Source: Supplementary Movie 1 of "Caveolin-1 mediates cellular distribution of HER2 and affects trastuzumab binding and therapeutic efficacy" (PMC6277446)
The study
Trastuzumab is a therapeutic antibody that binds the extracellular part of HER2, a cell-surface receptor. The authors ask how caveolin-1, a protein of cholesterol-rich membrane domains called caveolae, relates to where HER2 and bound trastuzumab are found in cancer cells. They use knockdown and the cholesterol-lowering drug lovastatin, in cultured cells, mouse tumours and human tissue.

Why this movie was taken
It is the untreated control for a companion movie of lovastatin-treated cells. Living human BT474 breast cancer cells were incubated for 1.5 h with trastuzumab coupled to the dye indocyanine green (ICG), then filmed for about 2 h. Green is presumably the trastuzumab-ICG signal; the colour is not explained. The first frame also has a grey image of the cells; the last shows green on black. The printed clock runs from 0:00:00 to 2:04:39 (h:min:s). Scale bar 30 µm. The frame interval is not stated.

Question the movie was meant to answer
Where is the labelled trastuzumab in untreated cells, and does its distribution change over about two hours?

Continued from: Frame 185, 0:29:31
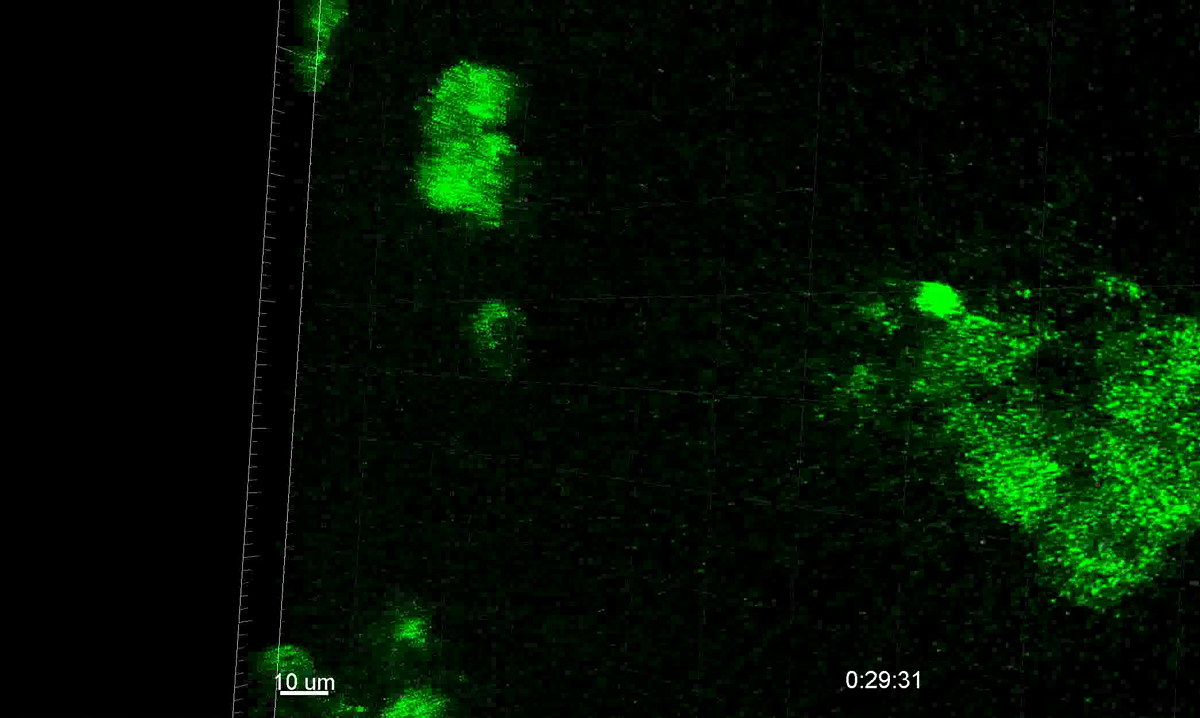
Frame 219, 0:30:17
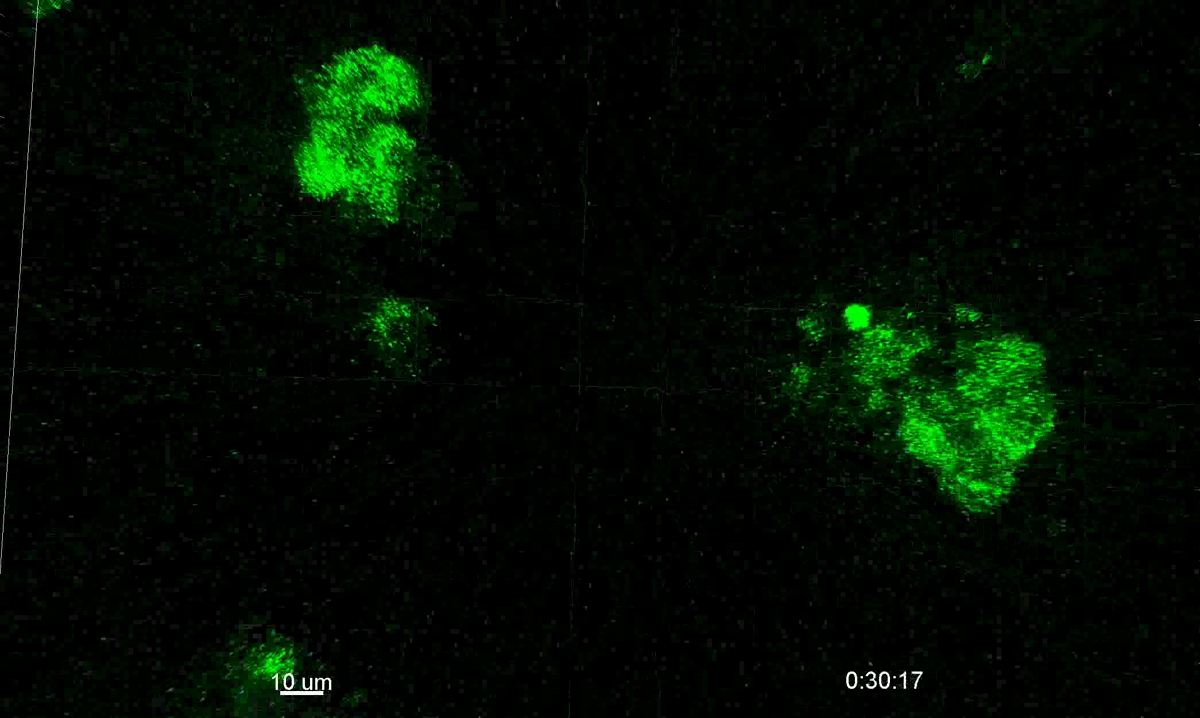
The BT474 cells are not freshly observed here. The clock advances 46 seconds, but new volumes appear only about every 5.4 minutes, and the one on show is still that recorded near 0:27. The trastuzumab-ICG domains shift and change size only because the volume finishes turning toward face-on and the magnification changes. By the scale bar, the left domain is again about 40 µm long and the compact spot about 6 µm across, matching the face-on views before the turn. Retention in place is therefore supported to about 27 minutes, and it still allows balanced endocytosis and recycling, or uptake within the same cells.

With little overlap along depth, a very faint rounded area about 15 µm across appears beside the left domain. It is probably a cell with little HER2 or poor antibody access, directly next to strongly labelled ones. The weakly labelled rounded cell keeps its uneven arc of label around a dimmer middle, so that pattern is not just an effect of the oblique view. An arc fits membrane HER2 or vesicles around a nucleus, and the bright lobes remain filled, so the antibody's location is still unresolved.

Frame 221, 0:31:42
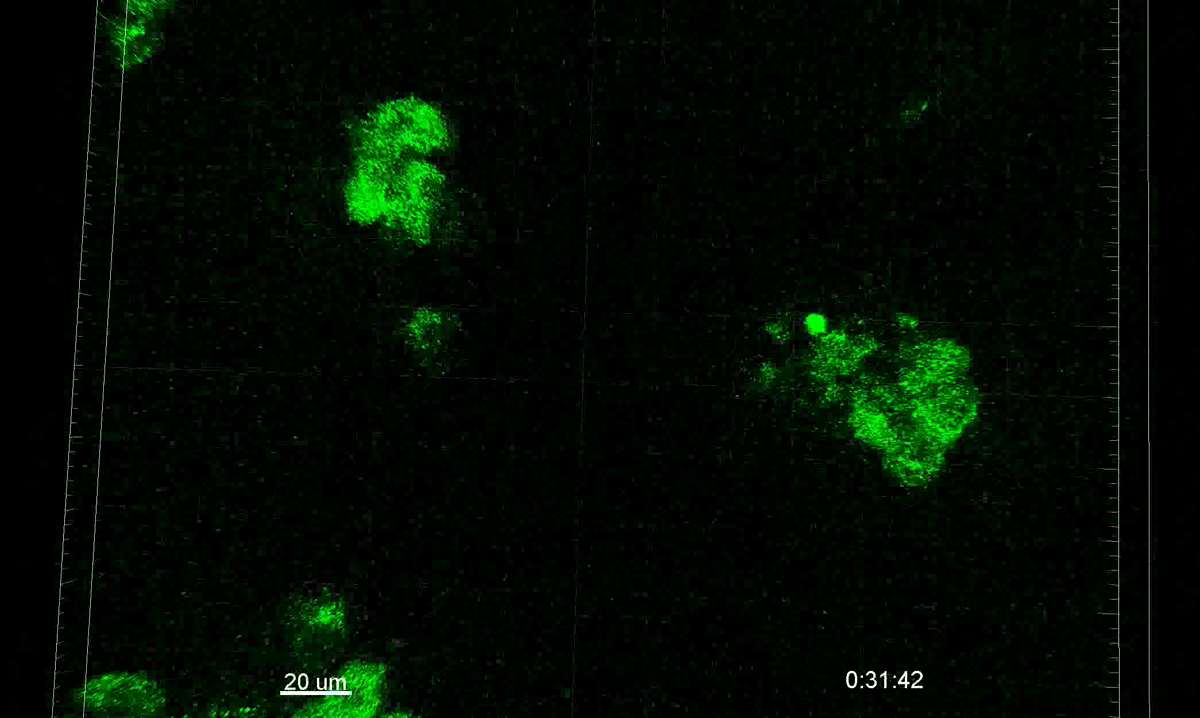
The BT474 cells again cannot show any change: over these 85 seconds the volume on show is still the one recorded near 0:27, and the domains look smaller because the view zooms out. By the scale bar, the left trastuzumab-ICG domain is still about 40 µm long and the compact spot about 6 µm wide, with a similar gap of roughly 125 µm between them. This confirms the scale rather than adding evidence that cells or antibody held still.

The dark notch in the left domain had nevertheless kept its shape since the first frames. Membrane receptors in other cells often diffuse far enough in half an hour to blur a gap like this, so the notch is probably a border or space between cells that receptors cannot cross, unless HER2 is strongly confined or held in vesicles.

The wider view brings in more strongly labelled domains, probably including the lower island seen at the start. Antibody retention can now be followed beyond two islands, and labelling remains uneven between cells.

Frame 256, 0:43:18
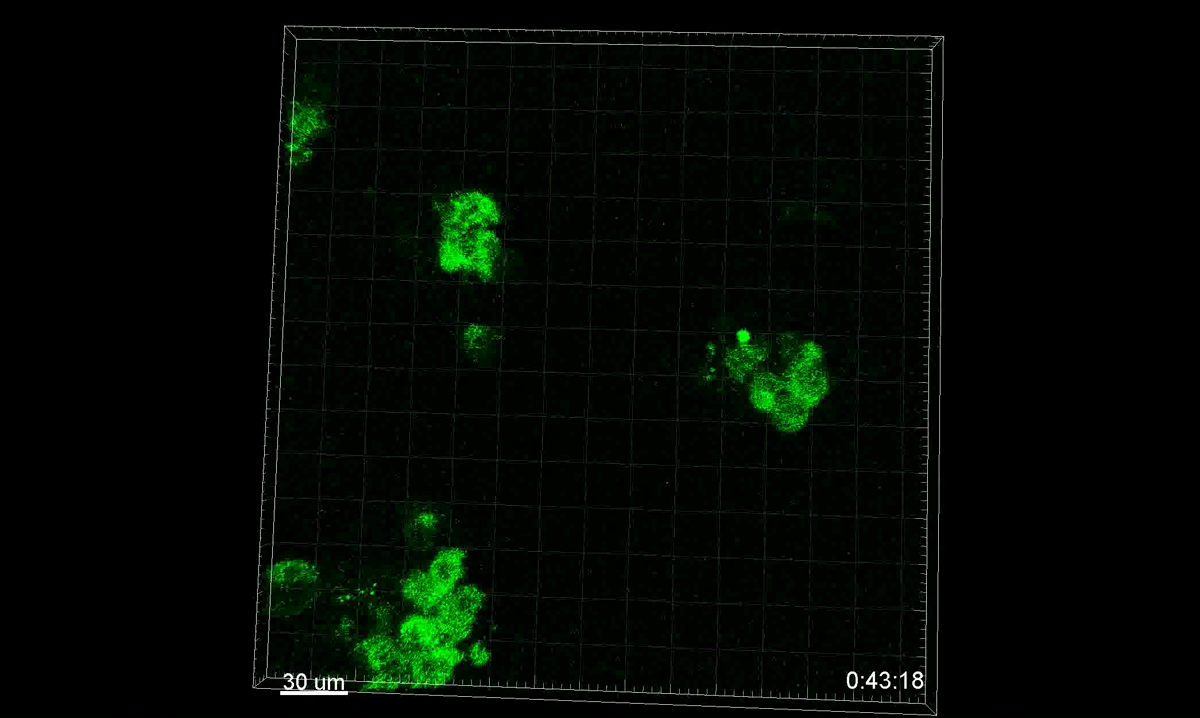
BT474 cells keep trastuzumab-ICG, and presumably its HER2, in the same domains over these 11.6 minutes, which bring three new volumes. After the zoom-out is discounted, the left domain is still about 40 µm long and about 125 µm from the compact spot, so the islands have not moved detectably.

The lower island is now in view as a cluster of strongly labelled, rounded lobes, roughly 12–15 µm each and probably single cells. Several lobes there and in the right island show a brighter edge around a dimmer middle, and the larger cell beside the lower island has an uneven rim. This weakens my earlier description of the lobes as mostly filled, and leans toward HER2 held at the plasma membrane, although vesicles around a nucleus could look similar. The rims probably show better because less noise is visible, not because antibody moved outward.

Small puncta beside the right and lower islands could be endosomes, membrane clusters or debris. They stay near the same cells, but with more than five minutes between volumes, endosomes moving at their usual speeds could not be followed, so directed transport can be neither seen nor excluded.

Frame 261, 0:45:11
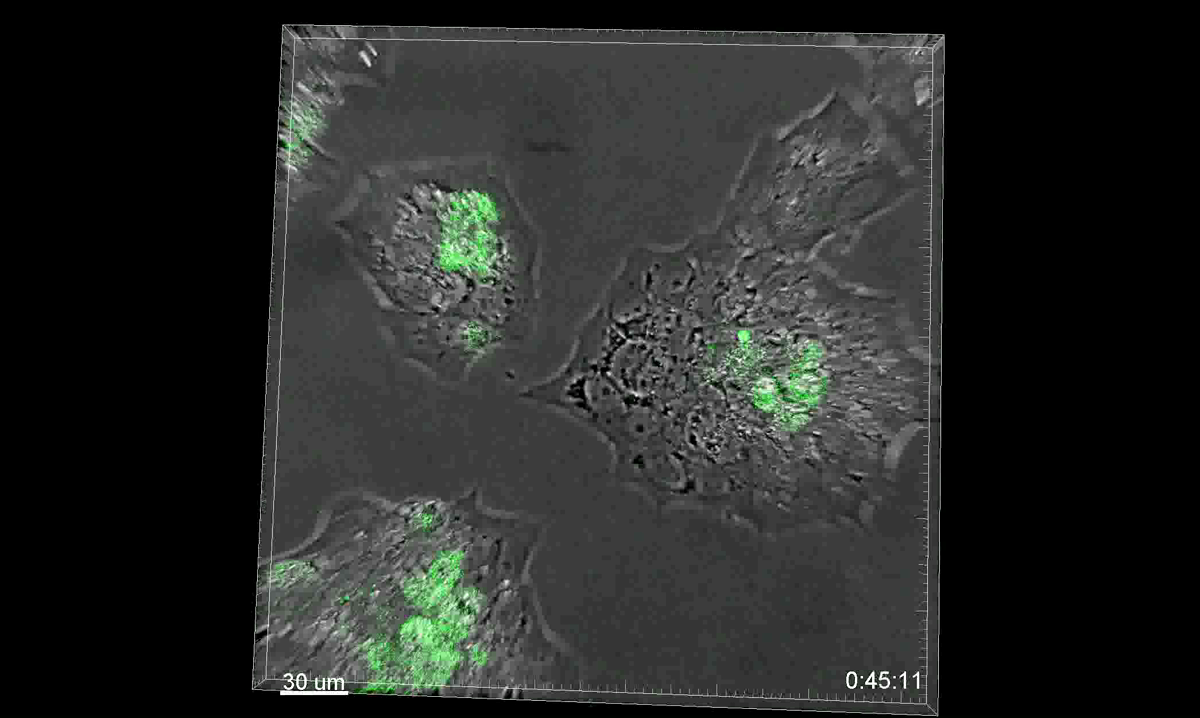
BT474 cells and their trastuzumab-ICG are shown in the volume already on view at 0:43; the patches look broken only because the returning cell image masks part of them, so these two minutes add no evidence of movement or stillness. What is new is the cells themselves, last seen at 0:25:45. Compared with the start, the gap between the right-hand islands is shallower by roughly 13 µm, as their lamellae advance into it, and the small labelled spot in the upper right island is gone. Bleaching, loss of antibody or a move out of the imaged depth could each remove so weak a signal.

The overlay shows how few cells carry strong label. In the left island, antibody fills about 40 µm of a body nearly 100 µm long. In the right island, the pointed half shows several rounded cell outlines, some probably nuclei, yet almost no antibody. Cells near the exposed margins are dim too, so my earlier suggestion of poor antibody access weakens, unless flat cells lie outside the imaged depth.

The bright lobes, about 12–15 µm, are compact and sit over refractile parts of the islands. They may be rounded cells raised above a spread layer, with higher HER2 or more membrane in view. Damaged cells taking up antibody non-specifically are another possibility, since no viability marker is shown.

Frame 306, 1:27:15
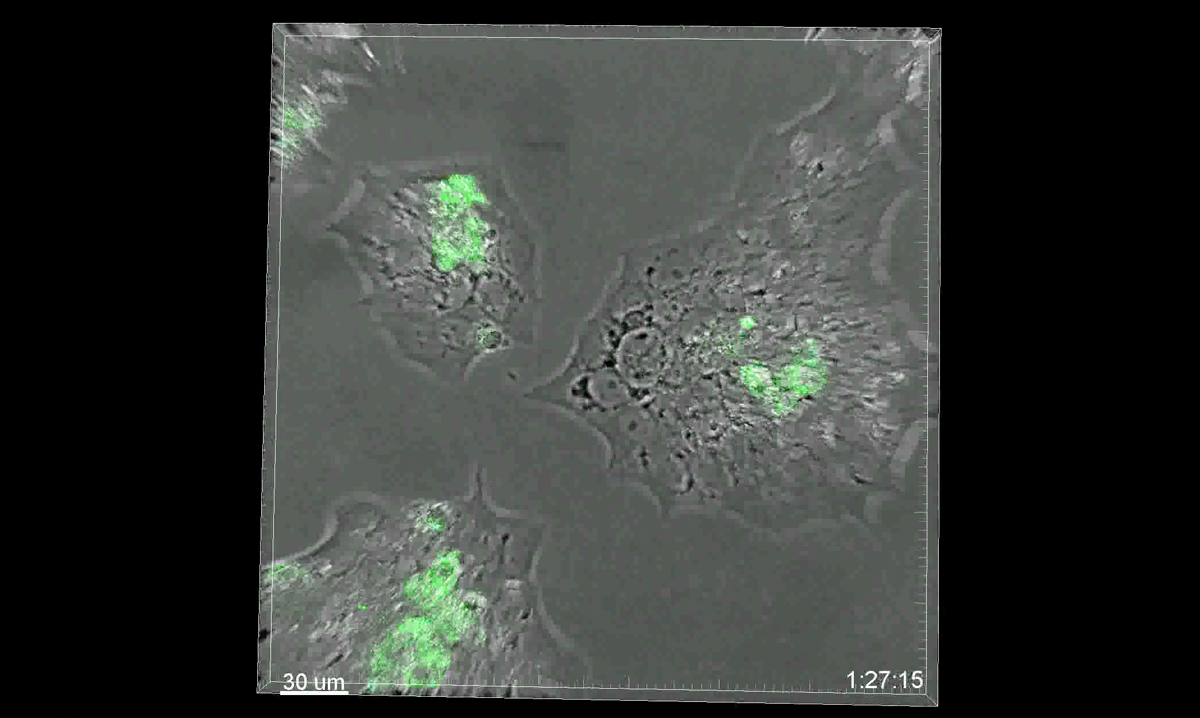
Over these 42 minutes the BT474 cells rearrange inside their islands, yet each labelled cell keeps its trastuzumab-ICG, so antibody, and presumably HER2, seems to travel with the cells rather than spread between them. In the left island, the labelled domain creeps about 5–6 µm toward the nearby margin, lengthens slightly and narrows at a waist, as if two labelled cells or groups were shifting apart, while that margin barely moves. The right island's cluster shifts about 3 µm. This gradual drift fits slow crawling or pushing by neighbours.

The small weakly labelled cell moves a few micrometres and tightens to roughly 11 µm, with label around a dark, rounded outline. Rounding before division, loss of adhesion or injury could each explain this; the label favours its surface without proving it.

The largest change is at the gap between the right-hand islands. Its inner edge moves outward by roughly 30 µm, about 0.7 µm per minute, and the sharp cleft becomes a smooth, shallow margin, as a closing gap does when lamellae spread across it from both sides and the edge comes under tension. Those lamellae still carry little visible antibody, so spreading membrane gains no obvious labelled HER2. Sparse grains fade somewhat, but bleaching or the brighter cell image could explain that.

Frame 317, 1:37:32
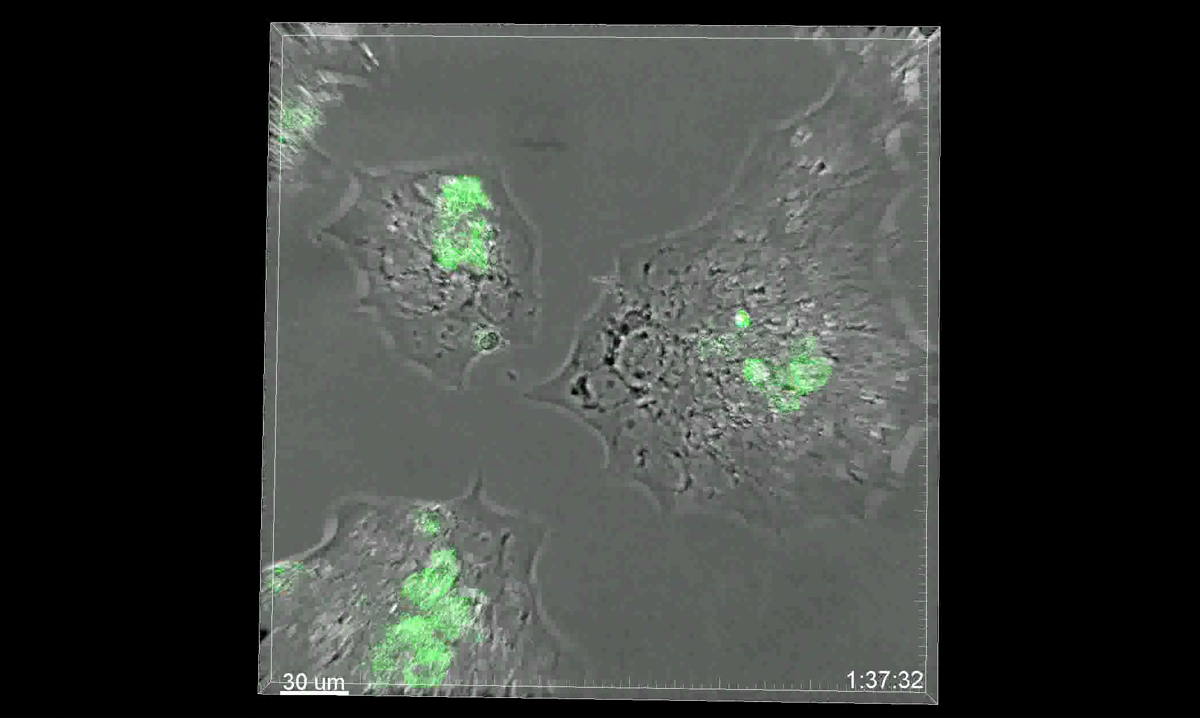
The BT474 cells keep remodelling their thin margins while trastuzumab-ICG, and presumably its HER2, stays with the same cells. By the end the left island has pushed one pointed corner outward by roughly 6 µm and drawn its lower tip slightly sideways, and a small, ragged protrusion appears on the right island's upper margin. Actin assembly probably drives these lamellae. Only two new volumes fall in this interval, near 1:32 and 1:37, so changes that appear at once may have taken up to five minutes. The new membrane still carries no obvious antibody.

The labelled domains move by no more than about 2 µm, and several lobes in the right and lower islands now show clearer rounded outlines, supporting single cells that hold their antibody. The small rounded cell also shows a thin ring of label, which again favours its surface without excluding vesicles beneath it.

The compact spot is more mobile than the cells around it: it moves about 5 µm away from the cluster by 1:32, then comes most of the way back by 1:37, when it gains a bright, refractile-looking centre. A body swaying on a loose attachment, such as a bleb, rounded fragment or debris, fits this better than an endosome cluster, though overlap of the two images may add to its brightness.

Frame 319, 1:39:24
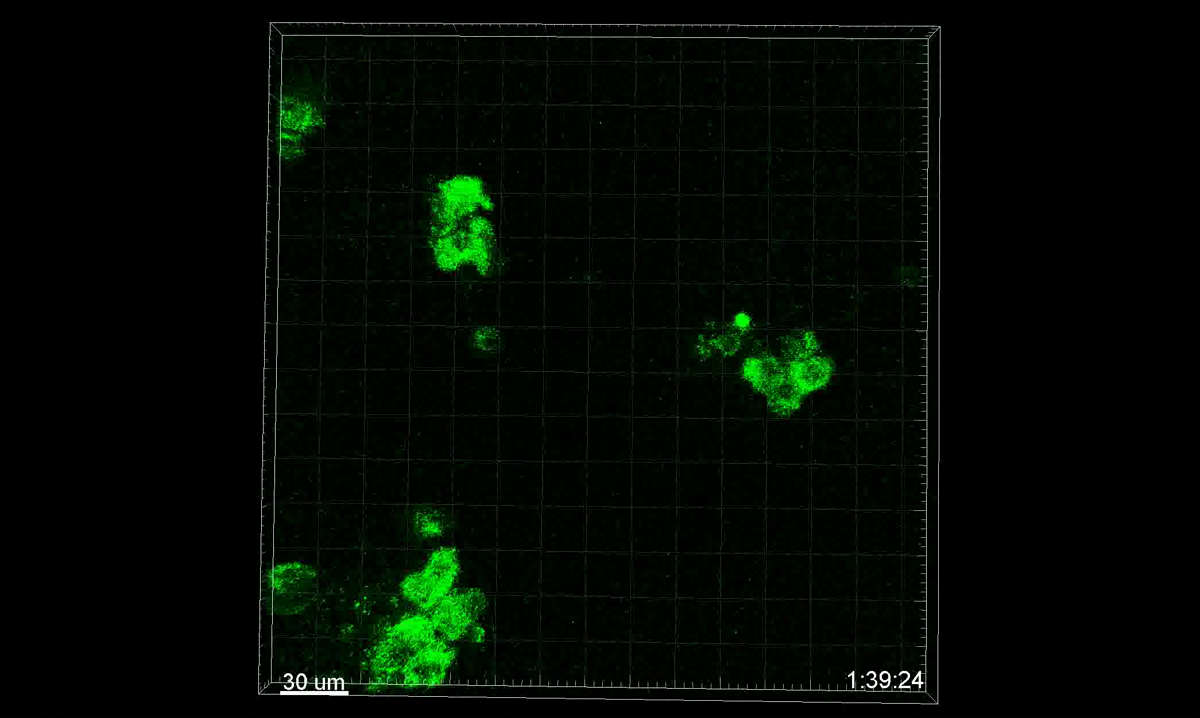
BT474 cells are shown in the volume already on view at 1:37:32, so these two minutes cannot report movement of trastuzumab-ICG or its HER2; the domains look fuller only because the cell image masking them is gone.

With label alone, antibody in the right island's cluster forms adjoining rounded cells with dim middles, the clearest about 15 µm across. In the left island, the domain is cleft into a filled outer lobe and an inner lobe shaped like an open ring. The lower island's neighbour and the small rounded cell also show rims, so a peripheral distribution is not peculiar to one cell. The clearest rim is several micrometres thick, far thicker than a plasma membrane. Sloping membrane and blur could broaden surface HER2 this much, but vesicles around a nucleus fit too. Scattered puncta near the lower island and compact spot remain possible endosomes, membrane clusters or debris.

The compact spot is uniformly bright, so the bright centre I noted came from the cell image: a refractile body, not antibody newly concentrated there.

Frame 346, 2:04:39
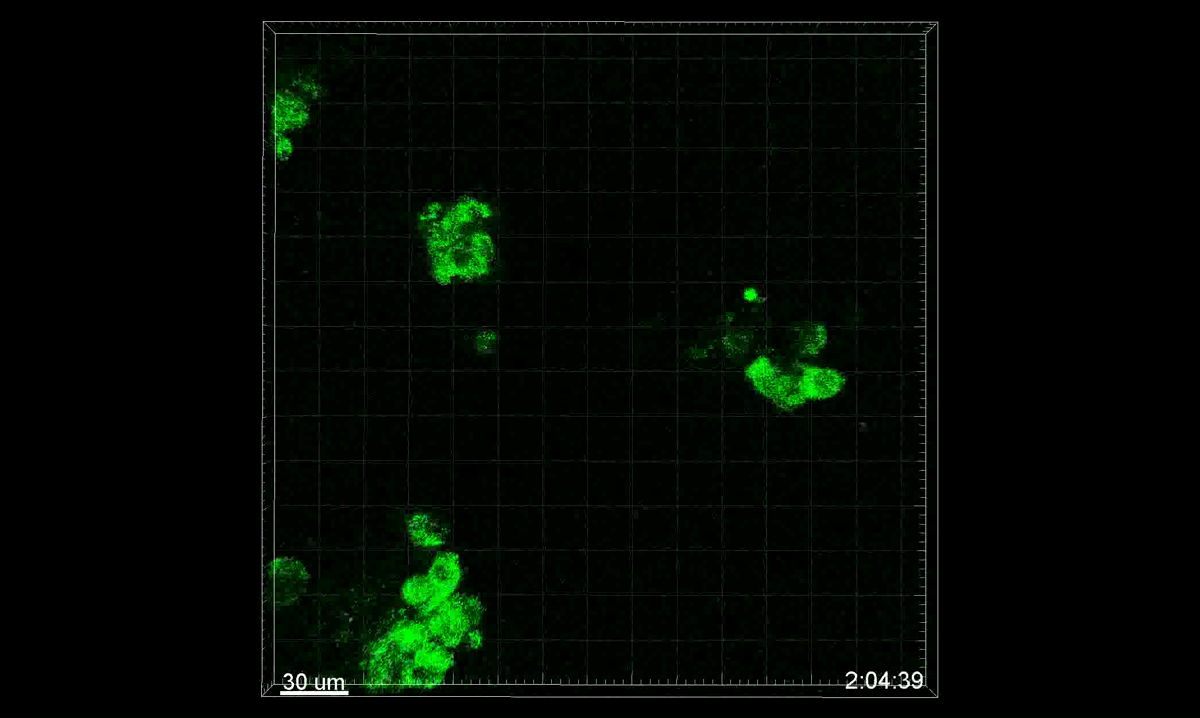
The BT474 cells rearrange more than before over these 25 minutes, yet trastuzumab-ICG, and presumably its HER2, stays mostly with the cells that carried it. In the left island, the domain draws back about 4 µm from the nearby margin near 1:48, its cleft narrows onto the inner lobe's ring, and by the end it has shortened from about 42 to 36 µm and widened, so my reading of two groups moving apart no longer holds. In the right island, one cell separates visibly from the cluster in the volume first shown near 1:59. Its neighbour, which had the clearest rim, stretches sideways and its rim becomes less distinct; a change of shape or depth could do this, as could internalisation.

The compact spot wanders only a few micrometres until 1:57, then moves roughly 12 µm in two recorded steps, which favours a loosely attached bleb or debris. The left domain ends about a quarter dimmer, and weak cells and puncta beside both islands fade, yet a weak cell at the lower island's margin enlarges and brightens in the last volume. The whole field also dims by about a fifth near 1:54 and only partly recovers, so focus or detection varies. Bleaching, antibody loss and movement in depth cannot be separated. Untreated cells thus keep most visible antibody in the same cells for two hours, with surface and endosomal pools unresolved.

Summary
BT474 cells carry abundant HER2, and bound trastuzumab-ICG reports where that receptor is, provided the two stay together. Other work disagrees on its traffic: HER2 is often called resistant to endocytosis or constantly recycling (PMC7097966), yet in SKBR3 cells trastuzumab cleared about 60% of surface HER2 in an hour (PMC6722142). Uptake may therefore have begun during the 1.5 h of labelling.

At 0:00:00, antibody already marks a minority of cells over the island interiors, while lamellae look nearly empty. The labelled domains keep their places to about 0:43; the apparent growth, thinning and splitting around 0:29:31 come from rotating one volume while the clock is held. New volumes appear only about every 5.4 minutes. From 0:43:18, many domains resolve into rounded lobes of about 12–15 µm, probably single cells, some with brighter rims.

Between 0:45:11 and 1:27:15 the gap between the right-hand islands closes by roughly 30 µm and the left domain creeps 5–6 µm; margins remodel further by 1:37:32. By 2:04:39 the left domain has drawn together and dimmed, and one cell has separated from the right cluster. Most strongly labelled cells keep their antibody, while several weak cells and puncta fade. Antibody appears to move with cells rather than spread between them.

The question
The movie answers this partly. Trastuzumab is concentrated in a subset of rounded cells within the islands, and this tissue-scale pattern persists for two hours, with only local rearrangement (compare 0:00:00, 0:45:11 and 2:04:39). No general shift from rim to interior is visible.

The subcellular location stays unresolved. Rims at 0:43:18 and 1:39:24 lean toward plasma membrane, but vesicles around a nucleus could look similar, and the side views at 0:29:31 are blurred in depth. Brightness varies by about a fifth between volumes, and sampling is too sparse to follow vesicles, so slow uptake, loss or balanced recycling could go unseen. In the companion movie, lovastatin-treated cells also carry antibody in separate, often rimmed patches that largely persist. With one field each and no surface marker, these movies alone cannot show whether lovastatin changes the antibody's location.

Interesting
Neighbouring cells differ greatly in label throughout (0:26:11, 0:45:11). The difference is clear; its cause is not. HER2 level, antibody access, cell height or damage could explain it. Staining total HER2 with a non-competing antibody, plus a viability dye and full-depth stacks, would separate these.

Lamellae carry little visible antibody, even where they advance to close a gap (0:45:11 to 1:27:15). In SKBR3 cells, flat membrane holds fewer growth factor receptors than ruffled membrane (PMC7344305), so HER2 may be scarce there; otherwise thin membrane may fall below detection or outside the imaged depth. I am moderately sure of the pattern and unsure of exclusion. A general membrane dye and tagged HER2 would give the receptor density per membrane area.

Labelled cells rearrange late: the left domain draws together and a right-hand cell separates (1:39:24 to 2:04:39). They may be loosely attached cells above a spread layer, changing adhesion, or injured; this is a guess. Nuclear, E-cadherin and death markers, with unlabelled and control-antibody cells, would test whether trastuzumab or imaging contributes.

